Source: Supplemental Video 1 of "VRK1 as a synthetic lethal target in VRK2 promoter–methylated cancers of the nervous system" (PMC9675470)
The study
The authors remove VRK1 from human glioma and neuroblastoma cell lines by CRISPR knockout or by induced protein degradation, and examine the effects on the cells.

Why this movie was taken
It follows nuclei live after VRK1 removal. The cells are LN443, a human glioblastoma line with low VRK2 (the paralog of VRK1). Their endogenous VRK1 is knocked out and replaced by a dTAG-VRK1 fusion, which the small molecule dTAGV-1 sends for degradation. They express EGFP-BAF (the grey signal); BAF is a VRK1 substrate that tethers chromatin to inner nuclear membrane proteins. Single panel, widefield, 40x objective. Per the methods, imaging began 4 h after dTAGV-1 addition, every 20 min for 48 h; the exact span of this file is not stated. No clock or scale bar is visible in the two frames seen. The logo at top left is from video-editing software. The caption gives no detail; cell line and treatment come from the text citing the video.

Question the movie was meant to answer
How do the EGFP-BAF signal and the nuclei behave over time, including in cells that divide, once VRK1 degradation is induced?

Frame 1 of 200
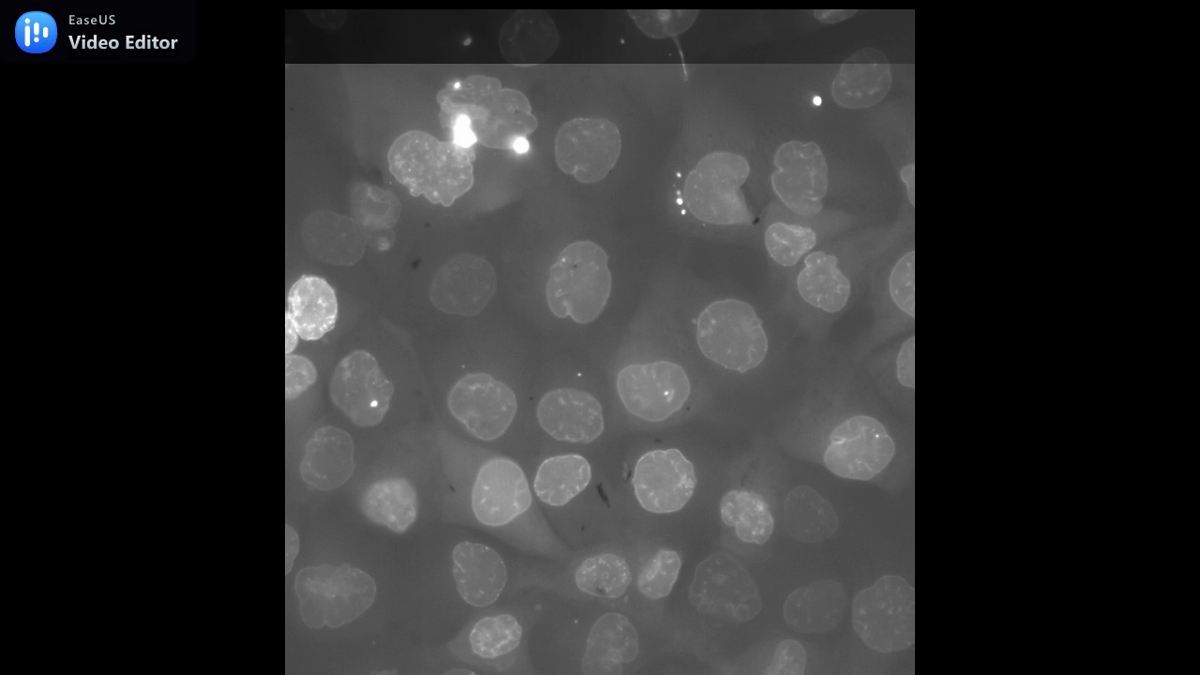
These glioblastoma cells are almost all in interphase, with their chromatin enclosed by an intact-looking nuclear envelope. BAF is a small dimer that crosslinks DNA and binds LEM-domain proteins of the inner nuclear membrane and lamin A, so EGFP-BAF traces the nuclear rim and also fills the nucleoplasm. From other work, VRK1 phosphorylates BAF near its N terminus, which weakens its grip on DNA. This helps chromatin detach from the envelope as mitosis begins. At mitotic exit, phosphatase activity lets BAF rebind chromosomes and helps gather them into one nucleus. With VRK2 low, these cells have little backup, so degrading VRK1 tests whether BAF stays bound to DNA and whether nuclei then re-form properly.

By the methods, dTAGV-1 has already acted for about 4 h, so VRK1 is probably depleted, and this is not an untreated baseline. Most nuclei are oval with a thin BAF rim, but many carry folds and internal streaks or foci, probably envelope infoldings or BAF-rich chromatin. A few are lobulated or deeply indented, which could be early VRK1 loss or the ordinary irregularity of tumour nuclei. Intensely bright bodies beside some nuclei may be BAF on micronuclei or extranuclear DNA, or aggregates or dead-cell remnants. EGFP-BAF level varies between cells, probably reflecting uneven expression. I see no clear mitotic figure yet.

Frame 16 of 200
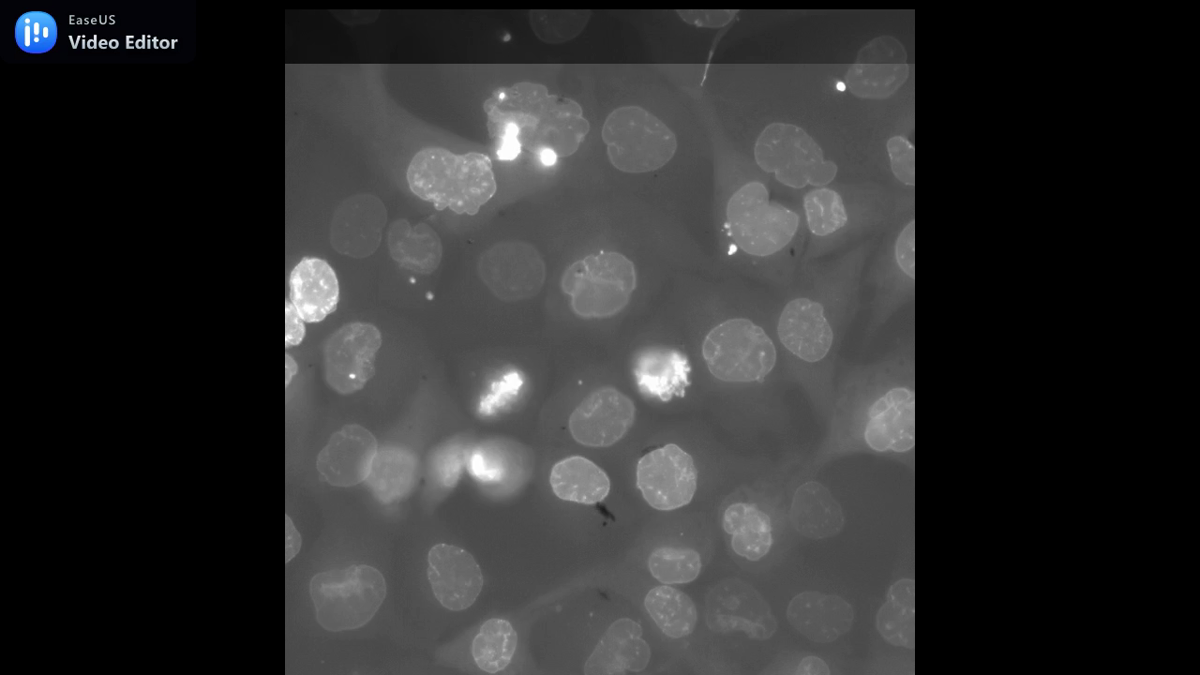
Three neighbouring cells have entered mitosis, and they handle BAF differently. In two of them, intact BAF-rimmed nuclei have given way to intensely bright condensed chromosomes: one set lies in a bar like a metaphase plate seen edge-on, the other is a ragged mass, probably prometaphase or a plate seen face-on. In normal mitosis, phosphorylated BAF is largely released from chromosomes at these stages. Its strong coating here therefore fits loss of VRK1 phosphorylation, leaving BAF locked on DNA, although this movie shows no untreated control.

The third cell first rounded up and lost its nuclear outline while EGFP-BAF spread smoothly through it, suggesting soluble BAF after envelope breakdown. Later a bright concentration appears between blurred cell bodies, perhaps BAF reloading at mitotic exit, but it is out of focus. Residual VRK1 or VRK2 might explain its early release. Interphase nuclei keep their BAF rims, and one central nucleus has gained a line across it, probably a deepening envelope fold.

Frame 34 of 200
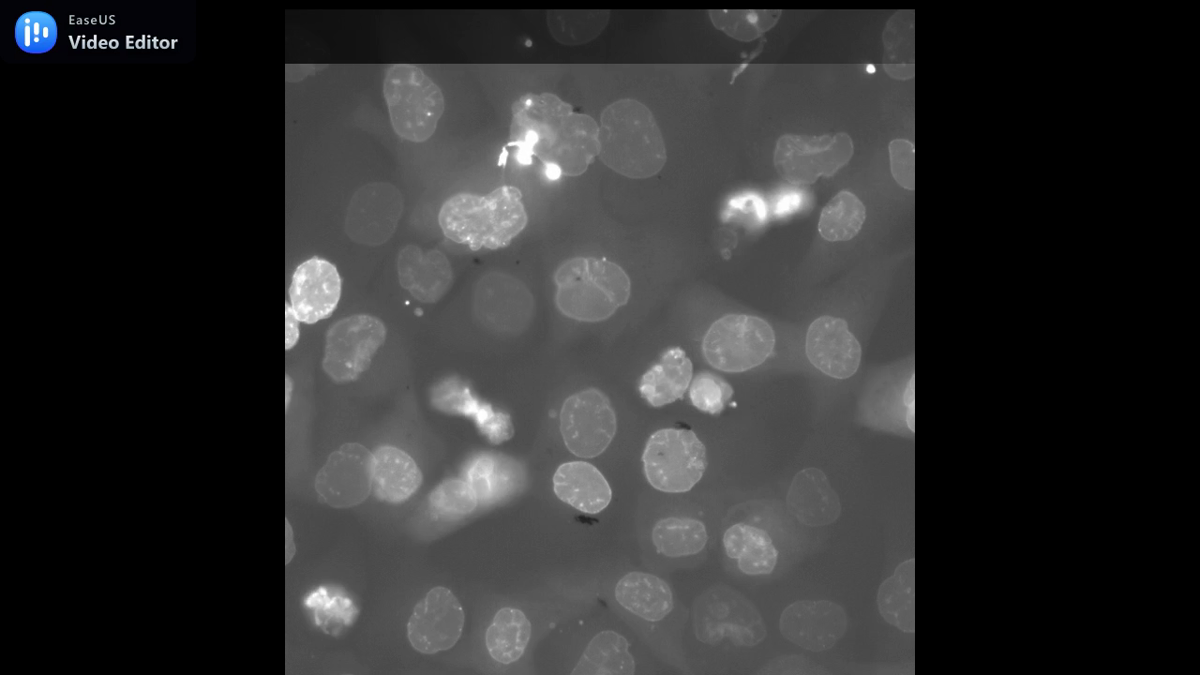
Chromosomes held in a dense BAF coat can still segregate, but they rebuild misshapen nuclei. The ragged set from the last note aligned into a plate with projecting arms, then split into two adjacent daughters. These now have BAF-rimmed outlines but are lumpy, one strongly lobulated, with bright internal patches. The neighbouring plate became a bent mass that is now two lobes joined at a narrow waist, either a chromatin bridge or overlapping daughters. Probably BAF that never let go crosslinks chromosomes and keeps membrane attached, so sister masses part poorly and reseal unevenly.

Another cell, previously a deeply indented nucleus, rounded up, condensed and separated into two intensely BAF-coated masses, one curved; a small dim body beside them may be a micronucleus. A further nucleus near the edge has just condensed into a bright clump, probably prometaphase.

The cell with diffuse BAF now shows two rimmed nuclei in still-bright cytoplasm, supporting mitotic exit. Non-dividing nuclei barely change, so the defect tracks with division.

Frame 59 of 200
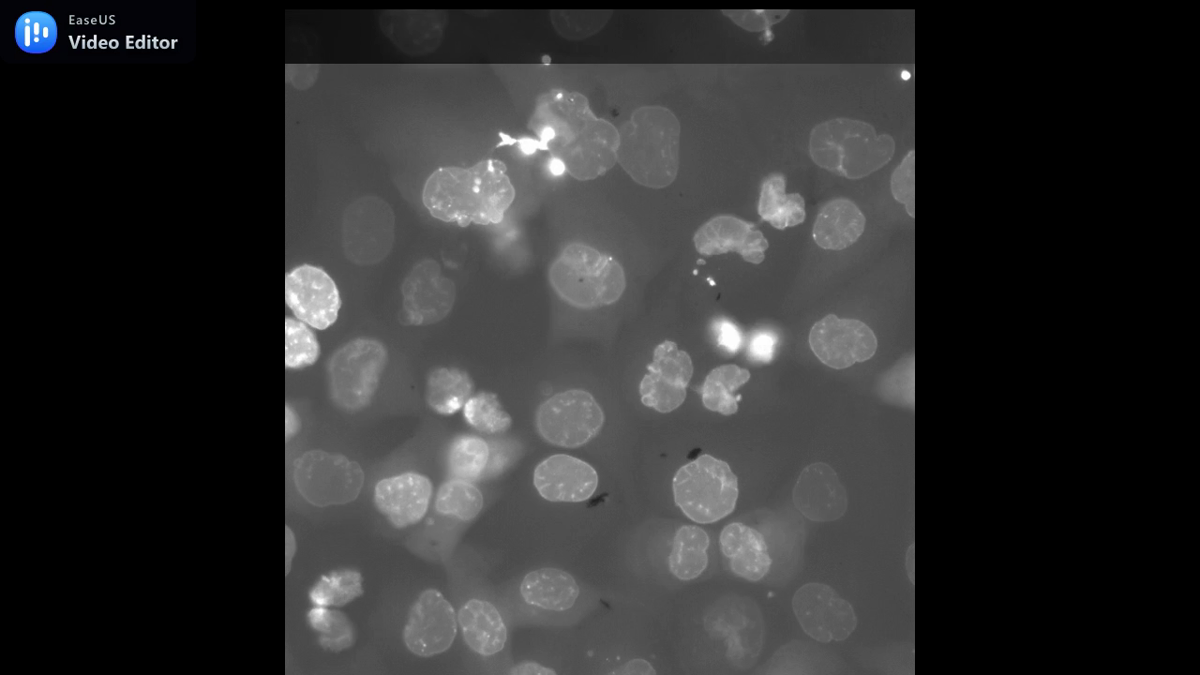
Division keeps turning single nuclei into misshapen daughters, and the deformity persists after the envelope re-forms. The curved, BAF-coated pair has lost its dense coat and become one lobed crescent and one notched nucleus, both with rims. Bright specks lie beside the crescent, where the dim body was. Similar specks already sat beside this cell's nucleus before it divided, so they may be older micronuclei or extranuclear DNA carried through mitosis, or simply debris. The earlier lumpy daughters remain lobulated, and a faint strand between them suggests a chromatin bridge.

The narrow-waisted mass is now two touching nuclei with a bright junction, so its sisters largely separated but may still share trapped chromatin. The edge clump stayed condensed for much of this interval before splitting into ragged, adjoining daughters. The nucleus beside the lumpy pair moved faster, from intact rim to BAF-coated plate to two compact masses, so persistent BAF does not uniformly stall anaphase. A dimly labelled nucleus left of the central one also condensed and now shows as blurred masses against the lower large nucleus, so a weaker BAF expresser appears to divide in the same way.

The diffuse-BAF cell has one smooth oval daughter and one brighter, folded daughter, so BAF release may favour normal reassembly, though this is one cell.

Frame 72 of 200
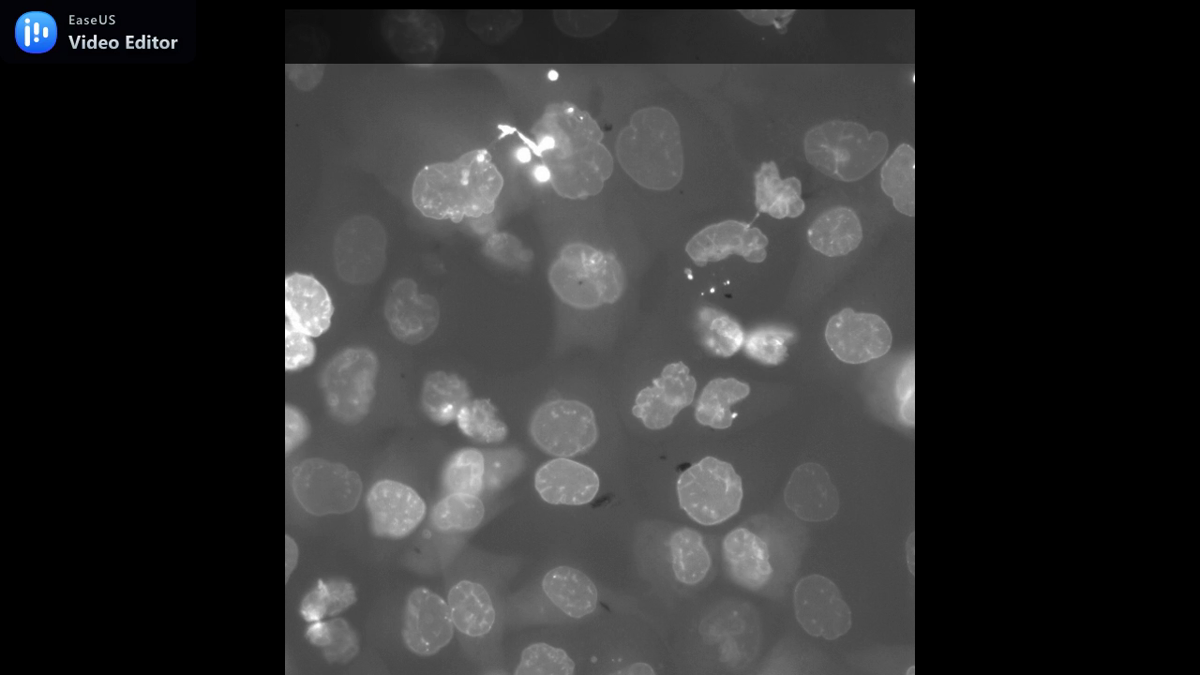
Mitotic exit continues: BAF-coated chromosome masses loosen into nuclei, and sister nuclei appear to stay tied by unresolved chromatin. The two compact masses lose their glare, spread and gain outlines, but stay uneven and meet at a bright point. Their fading fits chromatin decondensing and BAF shifting toward the rebuilt envelope, though the flattening of the rounded cells also alters focus.

As the crescent and its notched sister draw slightly apart, a thin BAF-positive strand comes into view between them. This is probably a chromatin bridge, left where BAF-crosslinked DNA failed to separate in anaphase. Both nuclei are already rimmed, so the envelope re-formed without severing the link. The specks nearby spread out, and one looks ring-like, favouring a micronucleus for that one; the others could still be debris.

The older lumpy daughters and both pairs with bright junctions do not round up. One central undivided nucleus gains bright foci among its folds, so interphase envelopes are not entirely static. I see no clear new mitotic entry.

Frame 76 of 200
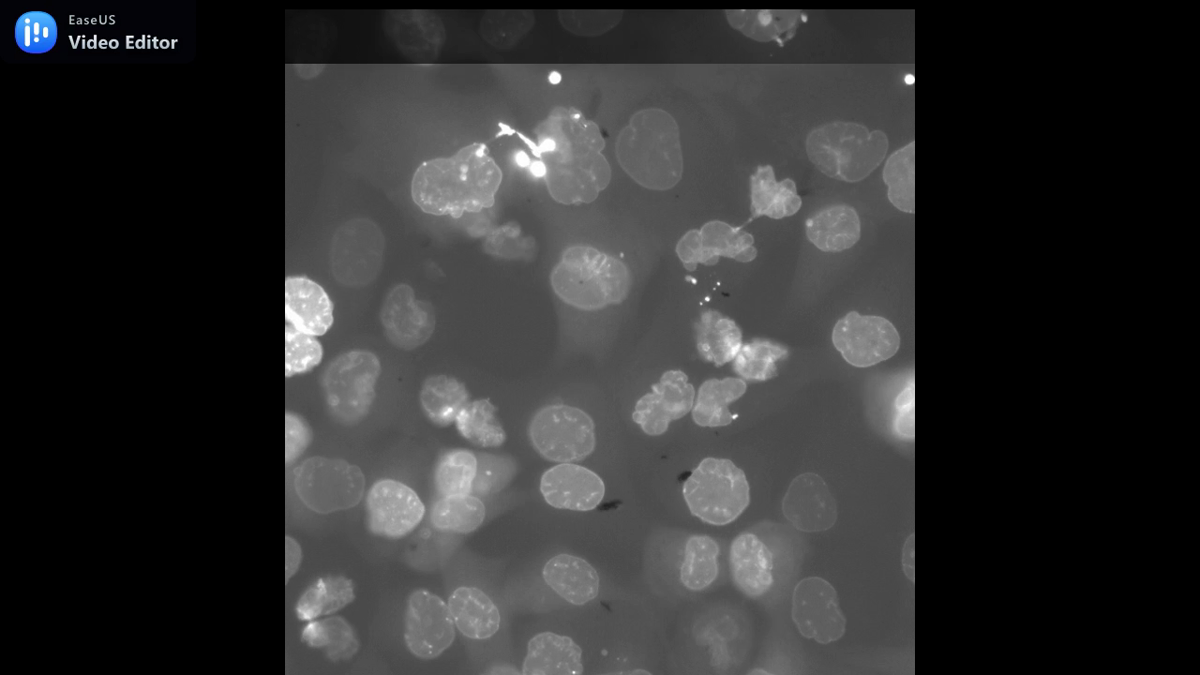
Nuclei rebuilt after division keep changing shape in interphase, so their deformity isn't fixed at anaphase. The crescent nucleus divides further into rounded lobes, each rimmed by BAF. The strand to its notched sister persists, and the notched nucleus narrows where the strand joins it, so the bridge is probably under tension as the cells spread. That pull may deepen the lobes; uneven envelope growth around BAF-crosslinked chromatin could do the same.

The newest daughters, near the specks, continue leaving mitosis. Their glare gives way to internal lines and small ring-like outlines, which suggests envelope folded into, or enclosing parts of, incompletely merged chromatin, but they are still too thick to focus fully. Their bright junction persists, as it does in the older pairs.

In the central undivided nucleus, the clustered foci resolve into radiating streaks, favouring envelope folds over BAF-rich chromatin clumps. I see no new mitotic entry and no bridge breaking.

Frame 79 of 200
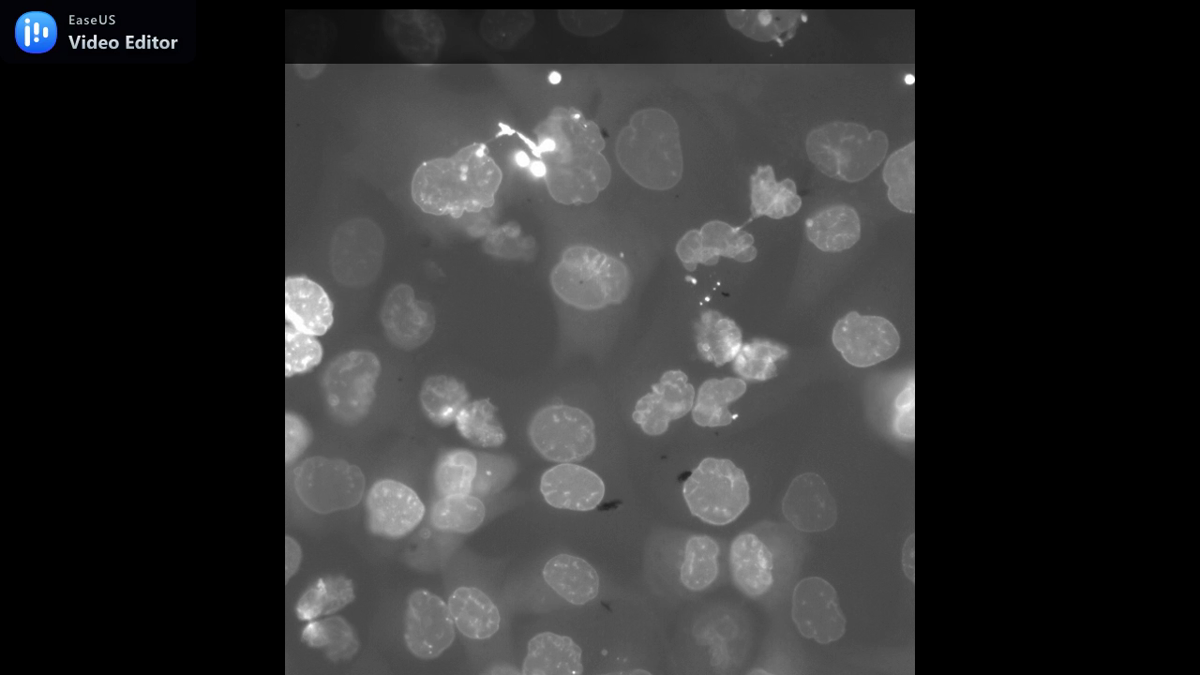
The nuclei and the EGFP-BAF signal do not visibly change here. The multilobed crescent stays tied to its notched sister by the same BAF-positive strand, the newest daughters keep their internal ring-like outlines and bright junction, and no cell rounds up or condenses its chromatin. Even the loose extranuclear specks, which would be expected to drift in living cells, hold their positions, so these frames probably repeat a single time point. The stillness therefore cannot be read as evidence that the bridge is stable or that the nuclei have stopped remodelling.

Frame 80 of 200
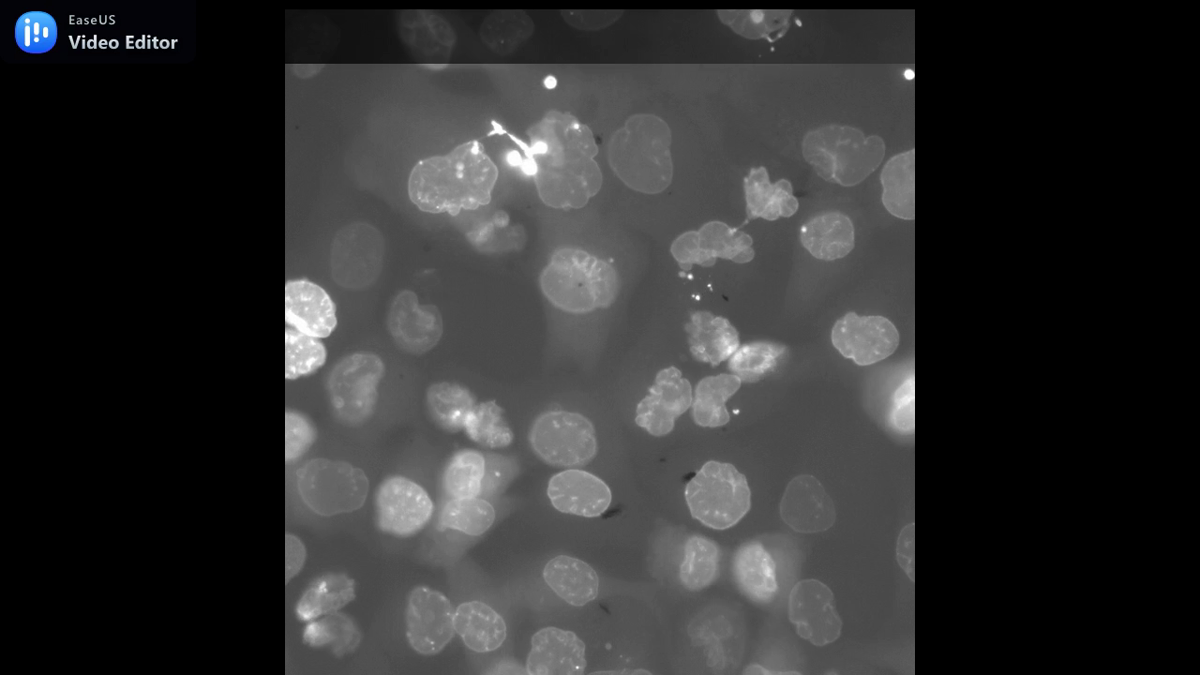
The nuclei hold their post-mitotic shapes through what looks like one new time point, with only small changes. Nuclei across the field and the loose specks now shift, and the specks rearrange relative to one another, which supports the last note's view that the preceding stillness came from repeated frames.

The BAF-positive strand still joins the multilobed crescent to its notched sister, so the probable chromatin bridge persists across a real step in time. Both nuclei keep their rims and lobes. Of the newest daughters, one looks narrower and smoother, perhaps because it turned or left focus as the cells spread, and their bright junction remains. The older ragged pair also stays joined at its BAF-rich contact.

In the undivided central nucleus, the radiating streaks keep their pattern, as stable envelope folds would. No cell newly rounds up or condenses its chromatin. Blurring of some nuclei is probably focus, not BAF leaving the envelope.

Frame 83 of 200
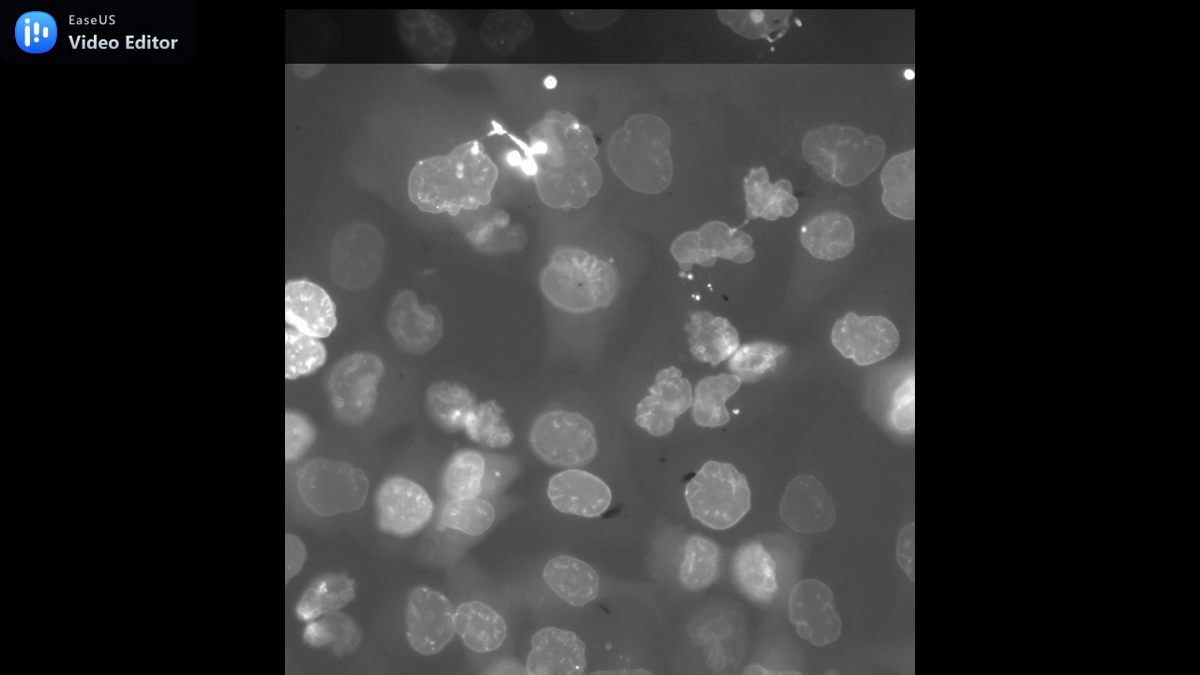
The nuclei and the EGFP-BAF signal do not visibly change. The strand tying the multilobed crescent to its notched sister, the bright junctions of the other sister pairs and the streaks in the central nucleus all stay the same, and no cell enters mitosis. The loose specks also hold still, so this is most likely one time point repeated, and it says nothing about whether the bridge or the envelopes are stable.

Together with the earlier pause, this suggests that each time point lasts three to four video frames. If the 20-minute interval from the methods applies, the ragged chromosome set seen earlier became rimmed, lobulated daughters within roughly an hour and a half. The neighbouring bar needed longer, perhaps three to four hours, to become two rimmed nuclei, so exit times differ between cells that keep BAF on their chromosomes. The probable chromatin bridge has then lasted about an hour and a half since it came into view, well after both envelopes re-formed. These durations are estimates, since the file shows no clock.

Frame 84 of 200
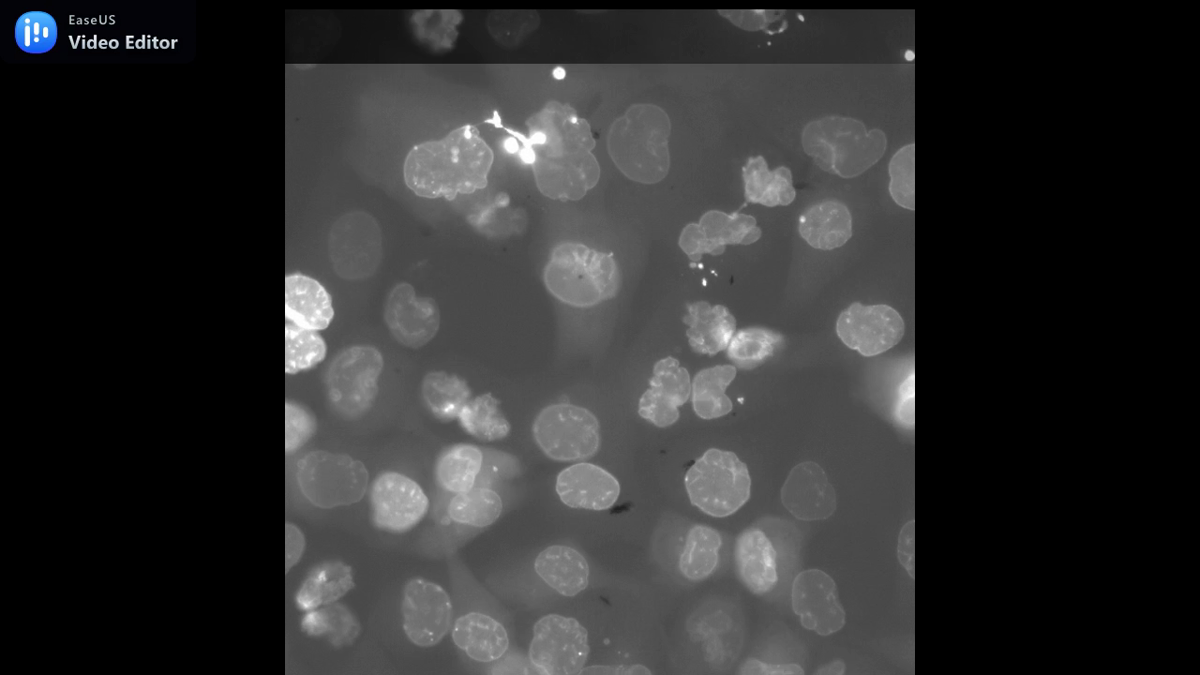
A nucleus at the upper edge of the field appears to enter mitosis, the first new entry since several cells divided earlier. Its BAF-rimmed, internally creased outline gives way within about one time point to a brighter, ragged mass, as expected if the envelope breaks down while chromosomes condense. BAF stays concentrated on that mass instead of dispersing, which again fits BAF left bound to DNA without VRK1 phosphorylation. The cell is partly out of view, so prometaphase is only probable.

Nuclei that divided earlier keep remodelling. The multilobed crescent shifts and tilts, and its strand to the notched sister looks slightly shorter but intact, so the link survives nuclear movement and is not simply being stretched. One of the older lumpy daughters becomes more deeply notched, and one of the newest daughters shows a clearer internal ring, probably folded envelope. The central undivided nucleus keeps its folds, with a line now more evident across one side.

